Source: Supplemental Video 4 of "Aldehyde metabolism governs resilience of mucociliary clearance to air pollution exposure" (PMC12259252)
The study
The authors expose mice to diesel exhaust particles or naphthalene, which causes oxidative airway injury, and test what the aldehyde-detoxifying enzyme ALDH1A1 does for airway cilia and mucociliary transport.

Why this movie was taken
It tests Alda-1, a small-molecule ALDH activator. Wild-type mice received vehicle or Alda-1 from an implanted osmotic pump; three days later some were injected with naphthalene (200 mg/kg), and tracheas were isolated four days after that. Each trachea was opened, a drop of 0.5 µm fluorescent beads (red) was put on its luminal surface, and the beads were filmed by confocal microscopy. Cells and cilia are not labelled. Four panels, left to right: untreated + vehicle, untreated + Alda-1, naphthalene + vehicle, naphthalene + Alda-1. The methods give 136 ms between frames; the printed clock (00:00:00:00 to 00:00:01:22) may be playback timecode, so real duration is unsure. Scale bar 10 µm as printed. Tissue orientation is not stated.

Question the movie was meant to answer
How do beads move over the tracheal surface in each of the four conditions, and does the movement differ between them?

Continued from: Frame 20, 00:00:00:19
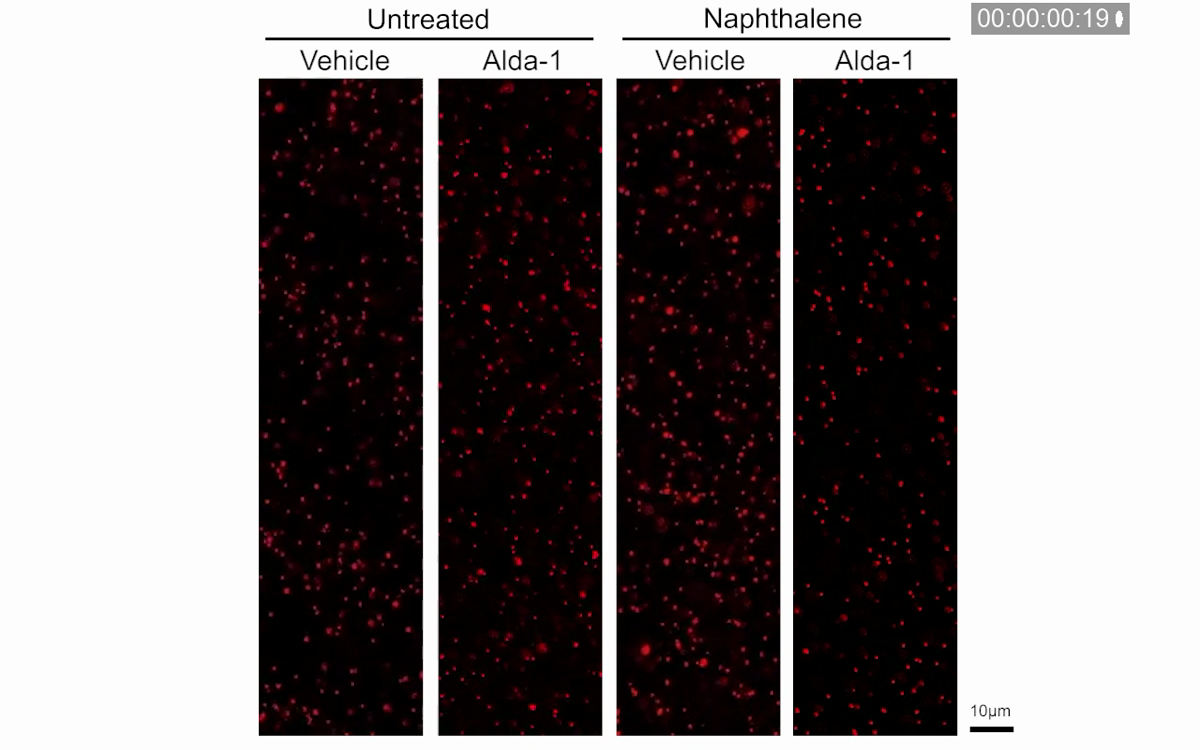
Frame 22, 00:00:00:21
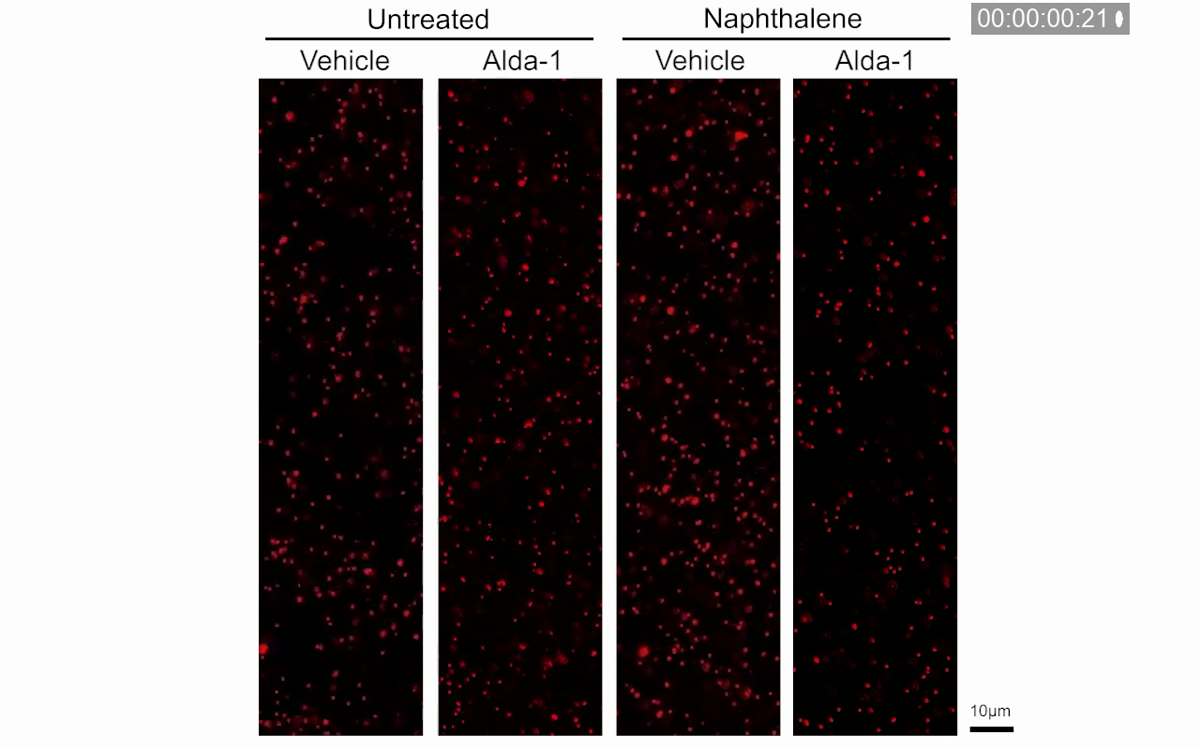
The four epithelia keep the same ranking, with the untreated tissues still sustaining directional pumping. With vehicle, beads travel about 3 µm along the usual diagonal and another bright clump is carried in from the upstream edge. With Alda-1, recognisable beads move about 4.5-5 µm. In Alda-1, more of that travel now falls in the first tick than in the second, unlike the last interval. Such shifting pauses, shared by all four panels, suit uneven video timing better than changes in ciliary beating.

After naphthalene + vehicle, most beads creep 1 µm or less, about 0.5 µm on average and mainly along the panel's long axis. This epithelium still lacks effective propulsion, although passive drift could mask even weaker ciliary driving.

After naphthalene + Alda-1, beads advance by about 1.6 µm toward the slow end, 2.2 µm in mid-field and 3 µm toward the fast end. Even the slow end outruns injured vehicle, and the fast end nearly equals untreated vehicle. That fits partial, uneven protection by aldehyde removal, but beads cannot distinguish spared cilia from faster repair.

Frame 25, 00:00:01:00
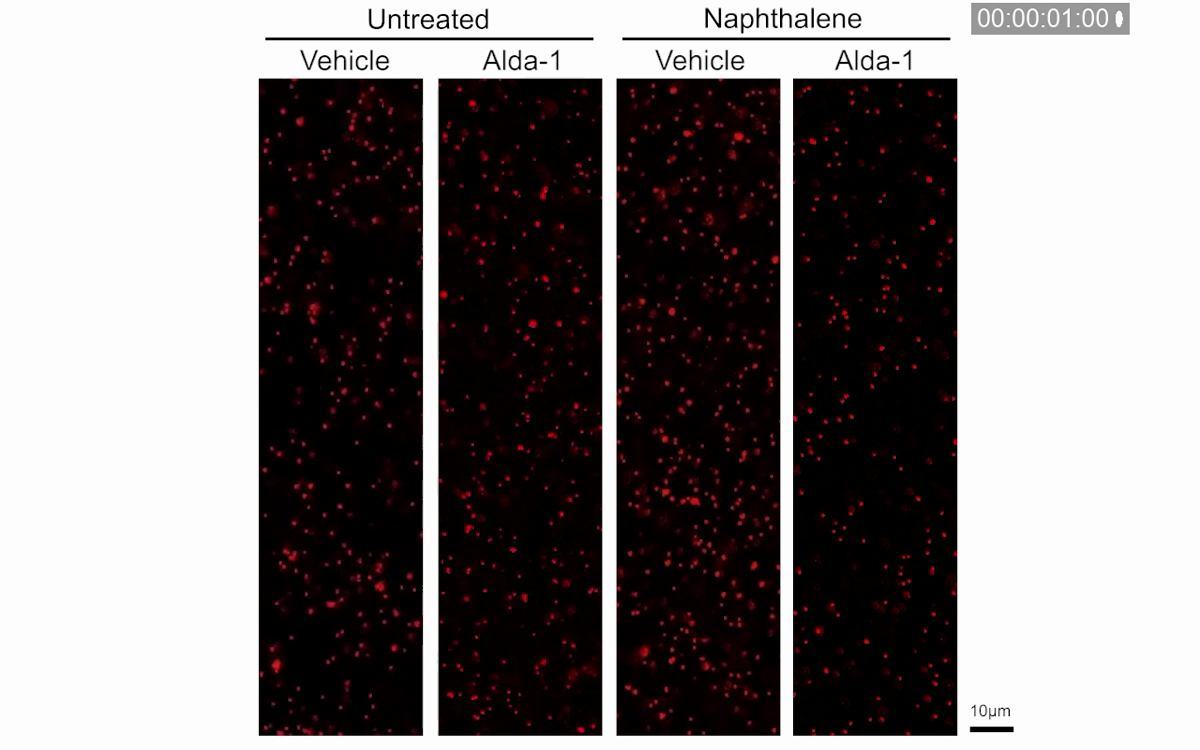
The untreated epithelia go on pumping fluid along their established diagonals. Tracked beads and small clusters travel about 3.5-4 µm with vehicle and 5.5-6 µm with Alda-1. The vehicle clump that was entering from the upstream edge is now wholly in the field, showing that this flow carries aggregates as well as single beads. About half the travel falls in the last tick in both tracheas, again better explained by video timing than by cilia speeding up.

After naphthalene + vehicle, several clumps stay near their positions while a few beads creep 1 µm or slightly more. The average drift is about 0.6 µm toward one end and 0.3 µm toward the other, and random jitter of nearly 0.5 µm around it accounts for the unequal single steps. Tethering to mucus or injured cells is therefore not needed to explain the beads that stay.

After naphthalene + Alda-1, beads advance about 1.6 µm toward the slow end, 3 µm in mid-field and 3.6 µm toward the fast end. Transport remains directional and graded, consistent with partial protection or repair of the ciliated epithelium.

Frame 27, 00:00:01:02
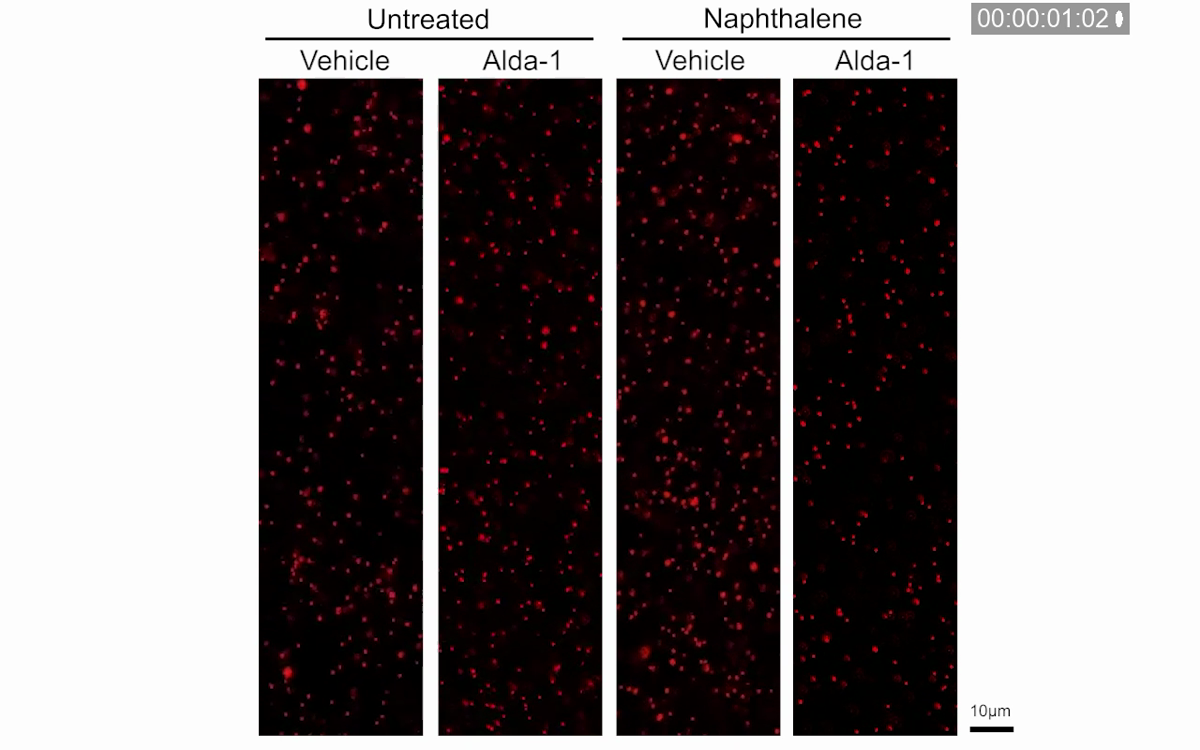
The untreated epithelia keep pumping in their established directions, and the gap between them holds. Beads travel about 2.5 µm with vehicle and 3.8 µm with Alda-1, a lead of about one and a half times, with the travel split evenly between the two ticks. The shorter distances in both tracheas come from the shorter stretch of recording, not weaker beating. Local differences in ciliation or bead height could still account for the lead.

After naphthalene + vehicle, beads drift only about 0.3-0.4 µm on average, less than their random jitter, and one near the side edge creeps further. That again fits poor coordinated propulsion, since freely jittering beads have not been trapped by thick mucus.

After naphthalene + Alda-1, beads move about 1 µm toward the slow end, 2 µm in mid-field and 2.6 µm toward the fast end, in a broadly shared direction. This epithelium still generates directional flow that the injured vehicle tissue lacks, consistent with partial protection or faster repair of its ciliated cells.

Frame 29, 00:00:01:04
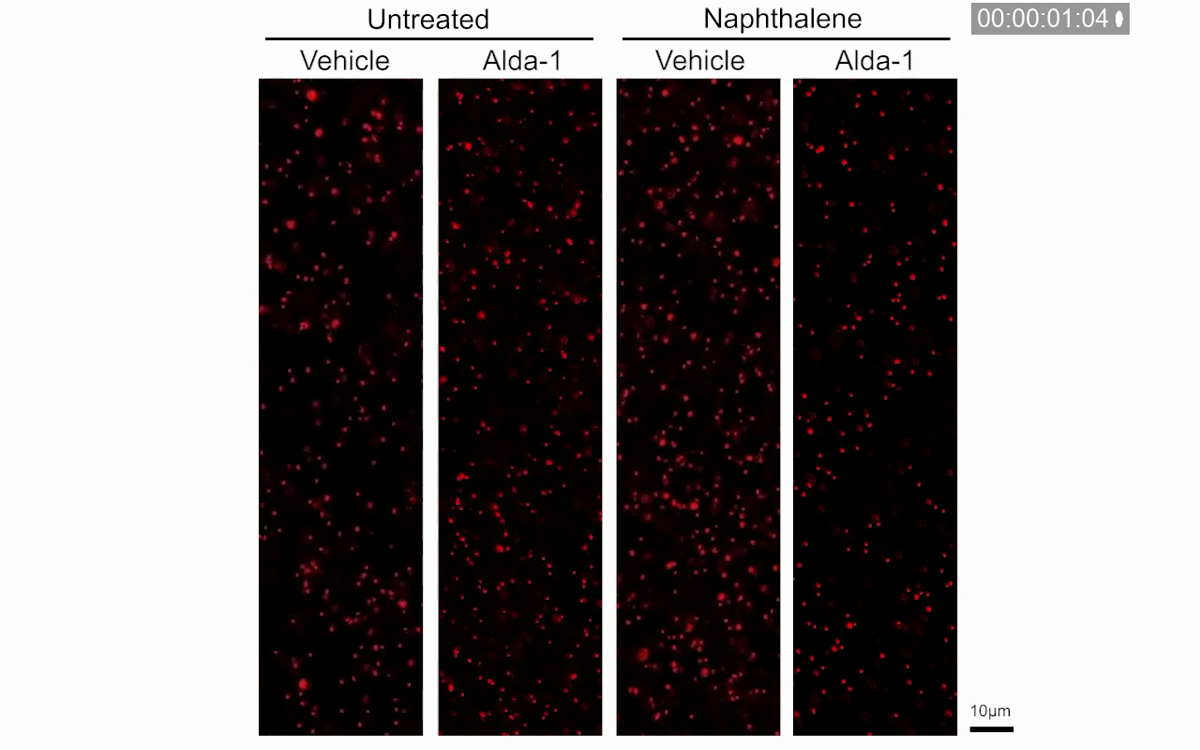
The untreated epithelia keep propelling fluid along their established diagonals, and both shift their beads further than in the last interval of equal tick count. Vehicle beads travel about 3.3 µm and Alda-1 beads about 4.7 µm. In both, four-fifths of this falls in the second tick. A change shared by two separate tracheas points to video timing rather than faster ciliary beating. The Alda-1 lead stays near one and a half times, with little overlap between individual beads, although one field per trachea cannot tie it to the drug.

After naphthalene + vehicle, beads shift only about 0.5 µm on average while the untreated panels lengthen their steps. This strengthens the case for poor propulsion, whatever the ciliary defect.

After naphthalene + Alda-1, beads advance about 1.5 µm toward the slow end, 2.2 µm in mid-field and 3 µm toward the fast end. That epithelium still transports fluid at an intermediate and graded rate, as unevenly spared or recovered cilia would.

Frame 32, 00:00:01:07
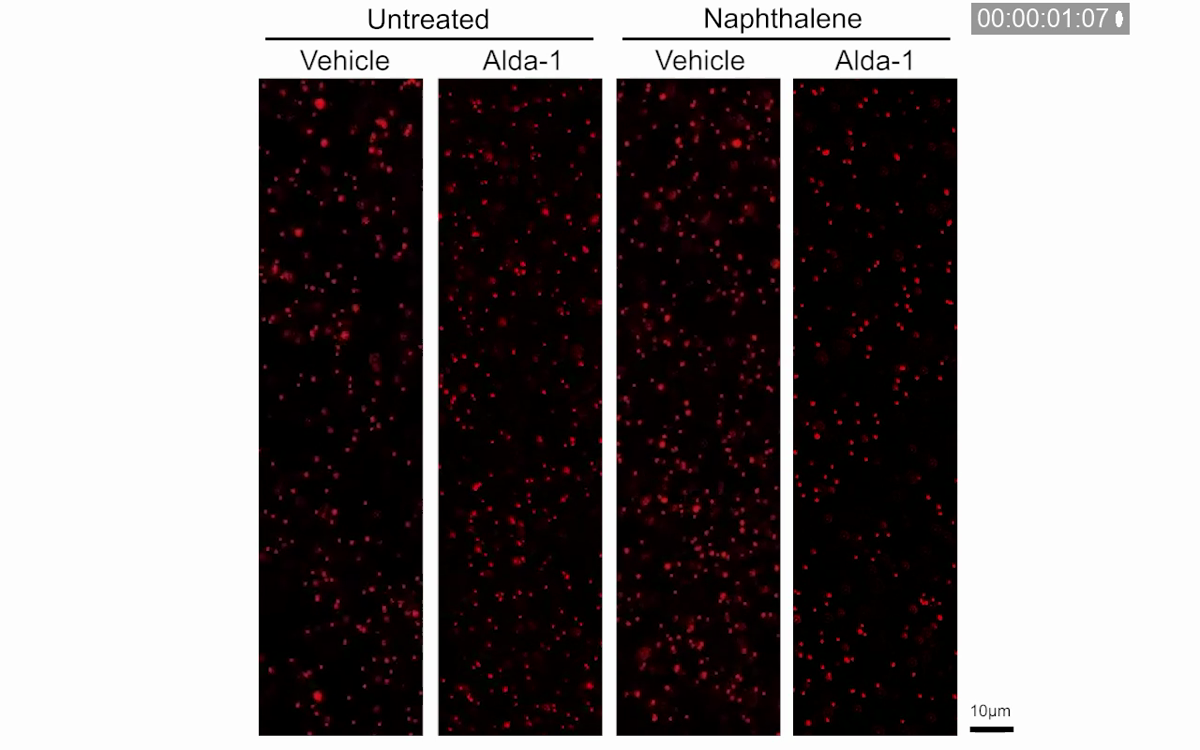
The untreated epithelia keep pumping along their established diagonals, but flow within the vehicle trachea is not quite uniform. Beads toward one end travel about 3 µm while those near the opposite end cover about 3.5 µm over the same ticks, so video timing cannot explain the difference. Local variation in ciliated-cell density or alignment probably could, as could bead height. With Alda-1, beads move about 4.5 µm, well above even the faster end of vehicle. Variation inside one field is thus less than half the Alda-1 lead, so the lead is real between these two fields, though not necessarily a drug effect.

After naphthalene + vehicle, beads drift only about 0.25-0.6 µm on average and keep their arrangement, well below even the slower untreated end. Local variation of that size does not account for this deficit.

After naphthalene + Alda-1, beads advance about 1.4 µm toward the slow end, 2.4 µm in mid-field and 3.2 µm toward the fast end, so this epithelium still sustains directional transport, consistent with partly spared or recovered ciliary beating.

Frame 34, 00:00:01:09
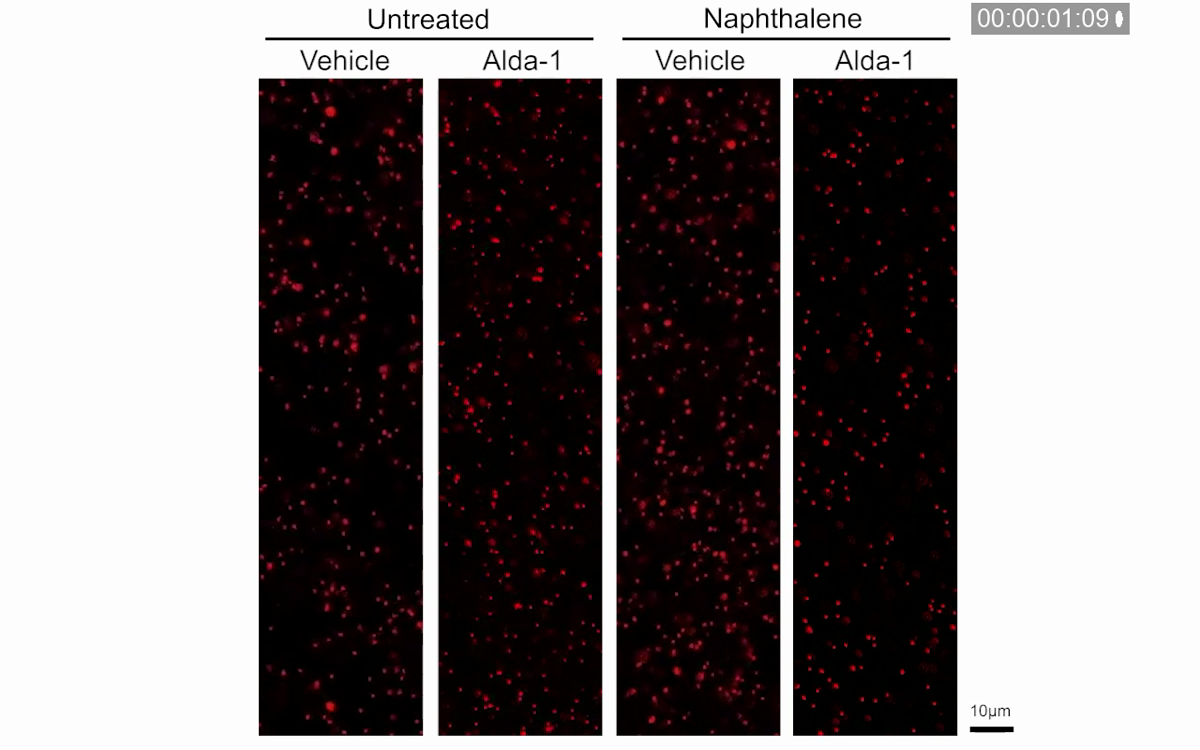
The untreated epithelia continue to pump fluid along their established diagonals. With vehicle, beads toward one end travel about 3.1 µm and those near the opposite end about 3.3 µm. The regional difference from the last note persists but is smaller, leaving only weak evidence for local variation in ciliation. With Alda-1, a tight bead cluster keeps its spacing while the field moves about 4.5 µm, as expected in smooth flow over well-aligned cilia.

After naphthalene + vehicle, one large clump shifts mainly sideways by roughly 1.5 µm while others move less. The beads around it slant the same way by about 0.7 µm on average, so the clump follows the weak local drift and adds a random step. Near the opposite end the drift runs along the panel's long axis instead. The surface may therefore retain a little activity, or passive flow, but still lacks effective propulsion.

After naphthalene + Alda-1, beads advance about 1.7 µm toward the slow end, 2.5 µm in mid-field and 3 µm toward the fast end, so graded transport persists, consistent with partly spared or repaired cilia.

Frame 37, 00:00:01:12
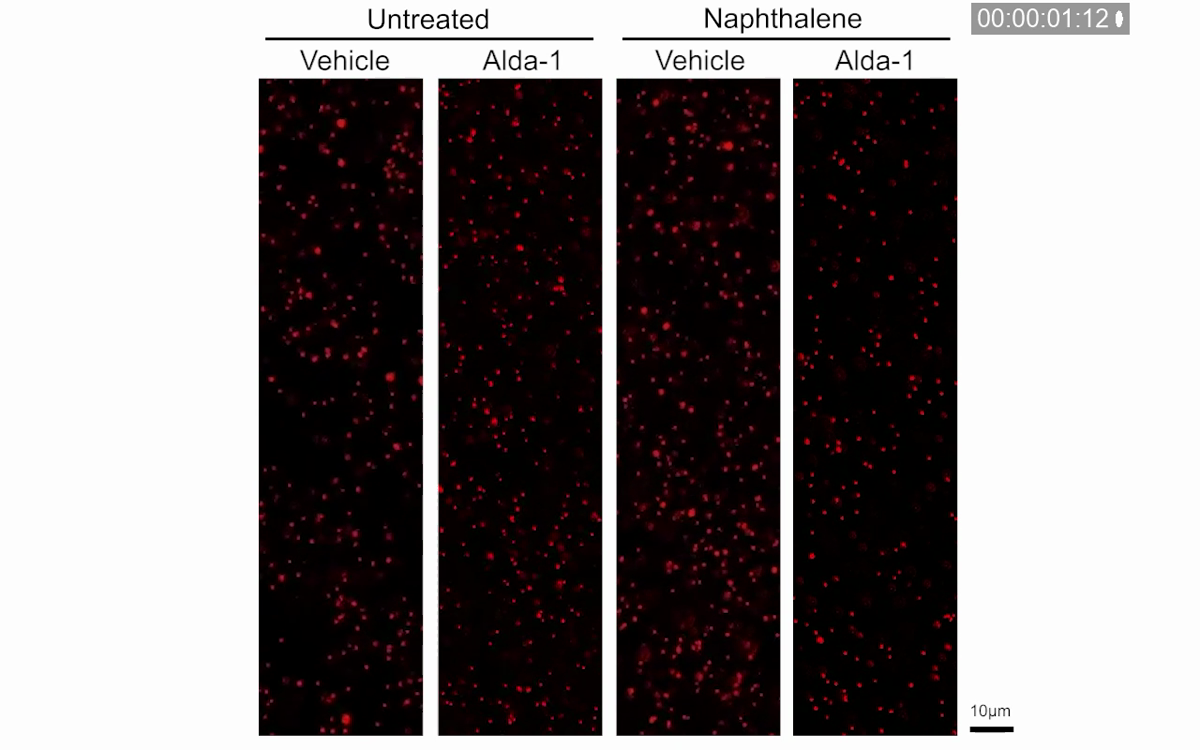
The untreated epithelia keep pumping along their established diagonals, and the vehicle trachea again drives fluid a little unevenly. Its beads travel about 3.5 µm toward one end and in mid-field, and 4.1 µm toward the opposite end, which has led repeatedly. Denser or better-aligned ciliated cells there probably could explain it, though bead height could too. With Alda-1, beads move about 5.5 µm, and a tight cluster keeps its spacing.

After naphthalene + vehicle, beads creep about 0.7 µm over most of the field and only about 0.2 µm toward one end, largely in a similar direction. This fits a weak shared drift, ciliary or passive.

After naphthalene + Alda-1, beads advance together by about 1.9 µm toward the slow end, 2.8 µm in mid-field and 3.8 µm toward the fast end. The fast end matches untreated vehicle while the slow end moves about half as far, as unevenly spared or repaired ciliated cells could produce.

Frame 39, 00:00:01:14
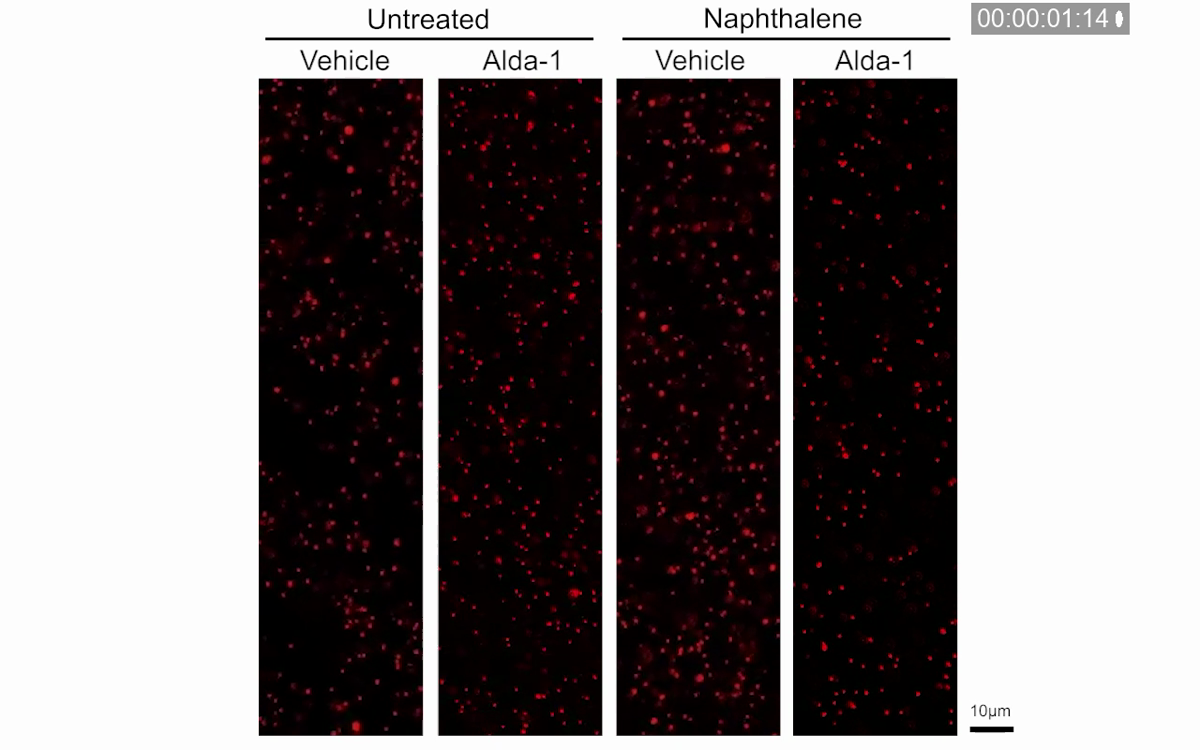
The untreated vehicle epithelium drives fluid almost evenly here. Its beads travel about 2.4 µm toward one end and in mid-field and 2.7 µm toward the opposite end, so the same end leads slightly and no slow patch appears between them. With Alda-1, beads move about 3.8 µm, keeping the lead of about one and a half times.

After naphthalene + vehicle, beads creep about 0.6 µm toward one end and 0.3 µm toward the other, again mainly along the panel's long axis. A second interval of shared drift suggests weak residual ciliary drive or passive flow.

After naphthalene + Alda-1, beads advance about 1.2 µm toward the slow end, 1.8 µm in mid-field and 2.3 µm toward the fast end, in a broadly shared direction. The fast end falls only slightly short of untreated vehicle, so its transport overlaps the uninjured range locally, consistent with spared or repaired cilia.

